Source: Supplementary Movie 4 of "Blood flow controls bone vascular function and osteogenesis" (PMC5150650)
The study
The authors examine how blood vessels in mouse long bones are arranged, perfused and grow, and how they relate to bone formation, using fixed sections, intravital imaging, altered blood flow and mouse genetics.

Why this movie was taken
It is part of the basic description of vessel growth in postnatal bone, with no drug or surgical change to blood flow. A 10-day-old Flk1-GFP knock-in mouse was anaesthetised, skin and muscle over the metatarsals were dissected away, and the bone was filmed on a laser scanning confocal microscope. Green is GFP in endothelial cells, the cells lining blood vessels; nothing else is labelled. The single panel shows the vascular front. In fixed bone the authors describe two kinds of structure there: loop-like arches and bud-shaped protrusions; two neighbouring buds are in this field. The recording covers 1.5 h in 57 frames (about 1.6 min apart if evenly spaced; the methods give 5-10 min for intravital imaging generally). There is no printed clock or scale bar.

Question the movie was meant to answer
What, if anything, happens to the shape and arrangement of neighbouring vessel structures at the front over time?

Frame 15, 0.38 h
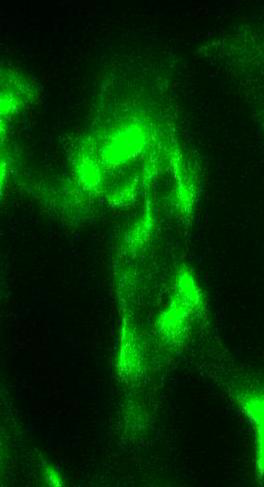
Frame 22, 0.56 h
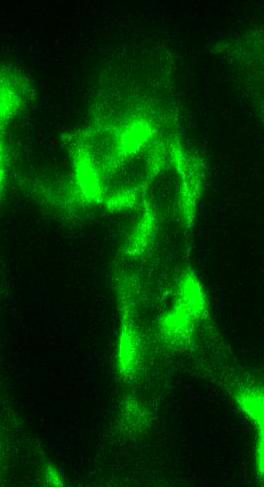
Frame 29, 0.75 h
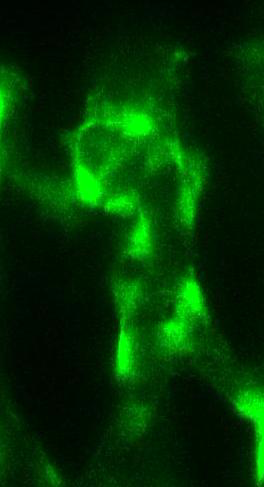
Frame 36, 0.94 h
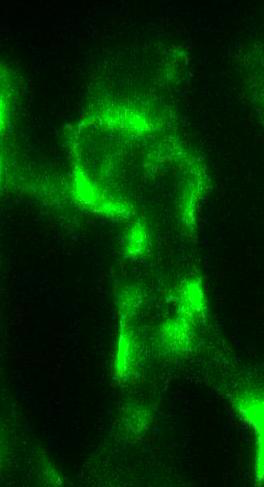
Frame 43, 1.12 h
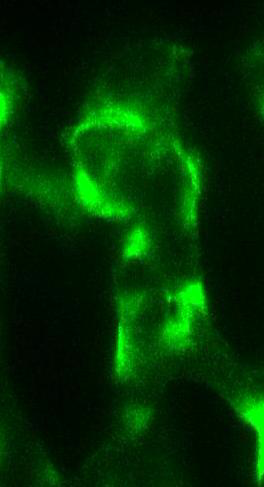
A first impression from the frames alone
Partition between the two buds opens within minutes at its rear end and does not re-form. Seen: at 0.64 h a thin oblique line still runs from the hook of the thin-walled bud to the lower cell. At 0.67 h it is weak near the lower cell, and by 0.72-0.75 h there is a dark gap there, while the forward part stays as a hook for about another 0.4 h. The gap lasts to the end. Inference: the opening is local, at one junction, with the remaining flap then slowly withdrawn, which would suit a breach of a cell contact better than uniform thinning. A tilted partition leaving the plane from one end would look similar.

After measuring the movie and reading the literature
Wall between vessel buds vanishes, perhaps from view
In one pair of touching vessel buds in living mouse bone, the rear of the thin wall between them disappears while part of it lingers as a hook, but other parts of the tissue change brightness at the same moment, so the wall may have tilted out of view rather than opened.

What could decide this cannot be run here: there is no z-stack, junction marker or blood tracer, and the test that could be run came out partly against the finding.

When two vessel buds meet at the growing front of bone, the wall between them must go before they share one channel. The first reader proposed that, in this one pair, the wall gives way at its rear end within minutes while the forward part stays as a flap.

The rear loss is real in this plane. Rear bands keep 4% of their contrast after frame 30, the level of featureless regions, and it does not return through frame 57. A band through the lower part of the hook changes little and is lost near frame 42. But a scan of 13 bands shows the hook is the exception: 3 of 13 bands persist, while the most forward 3 of 3 halve at the same frames as the rear 5 of 5. 'Rear end only' is too strong.

Two other points need correcting. The rear wall was weakening from about frame 16 and sliding sideways, so this is the end of a slow decline. And the clock is doubtful: the published stills labelled 0 to 90 min match, by eye, only about frames 12 to 30, about 5 min per frame, as the Methods allow. 'Within minutes' then means about 20 minutes.

The cause is open, and the weight has moved away from a breach. Between frames 23-25 and 30-32, 8 of 10 other structures change by at least 14%, six dimming and two brightening, including a cell at the field edge; only 1 of 10 did so in the interval before. Cells turning or moving through a thin optical section would do this, and an oblique wall would leave the plane from one end. The stalk pattern does not jump, so it is not one rigid focus step.

The source paper already presents this movie as bud anastomosis. Its caption says the contact gradually disappears, Fig. 3i puts arrows at both ends of the wall, and Supplementary Fig. 2d shows anastomosis in fixed bone after artery ligation. It does not state an order. Merging of vessels is known from mouse cornea, chick membrane and zebrafish anastomosis. No other opened movie has two touching buds.

Seen: loss of wall signal, uneven along its length, in one event. Inferred: fusion. Untested: breach, lumen continuity, and any rule for other buds. A z-stack series with a VE-cadherin reporter and dextran would decide.

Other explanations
1. True local breach of a bud-bud contact, with a flap left behind (about 22%). For: rear bands fall to 4% while 3 of 13 bands persist to frames 41-43; no re-formation; the authors read it as anastomosis. Against: 3 of 3 most forward bands halve at the same frames, and most of the field changes too.
2. Fusion by gradual loss of the whole contact, as the caption says (about 15%). For: the slow decline from about frame 16 and the joint loss of front and rear bands. Against: the bands at y161-169 persist.
3. One vessel with cells moving inside it, never two spaces (about 8%). For: no tracer; the compact inner space is brighter than the large lumen, 71 against 62 at frame 24. Against: a ridge between two minima until about frame 26.
4. Bleaching or global fading alone (under 1%). Whole-image mean falls only 54 to 44 over the movie and two structures brighten by over 20%.

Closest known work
Nearest: PMC5150650 (source, opened): same event and movie, loss of contact called gradual. Left as new: only the order along the wall, in one event and one plane, and that is confounded. 
PMC6045577 (opened, passages): mouse cornea 'reverse intussusception', parallel vessels merging, followed over days; different tissue, no breach timing. 
PMC8380458 (opened, passages): zebrafish anastomosis through a junctional ring and luminal pocket; has the junction reporters missing here. 
PMC8669669 (opened, passages): chick membrane 'coalescent angiogenesis', removal of tissue pillars between capillaries. 
PMC4401649 (not opened; search abstract only): vessel pruning by contact resolution.

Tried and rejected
My earlier draft relied on one forward band (y160-165), the most favourable; the 13-band scan shows it is not typical of the forward end, and the claim was narrowed. The earlier statement that the stalk does not change in step was also too strong: mid-stalk brightness falls to 0.85 and the right lower cell to 0.83, although stalk pattern dissimilarity stays low. Sigmoid fits for y155-162, y172-177 and y178-184 were unstable and are not used. Registration of the bud region gave up to 14 px of apparent shift late in the movie from reshaping and was not used. Figure stills were matched to frames by eye only.

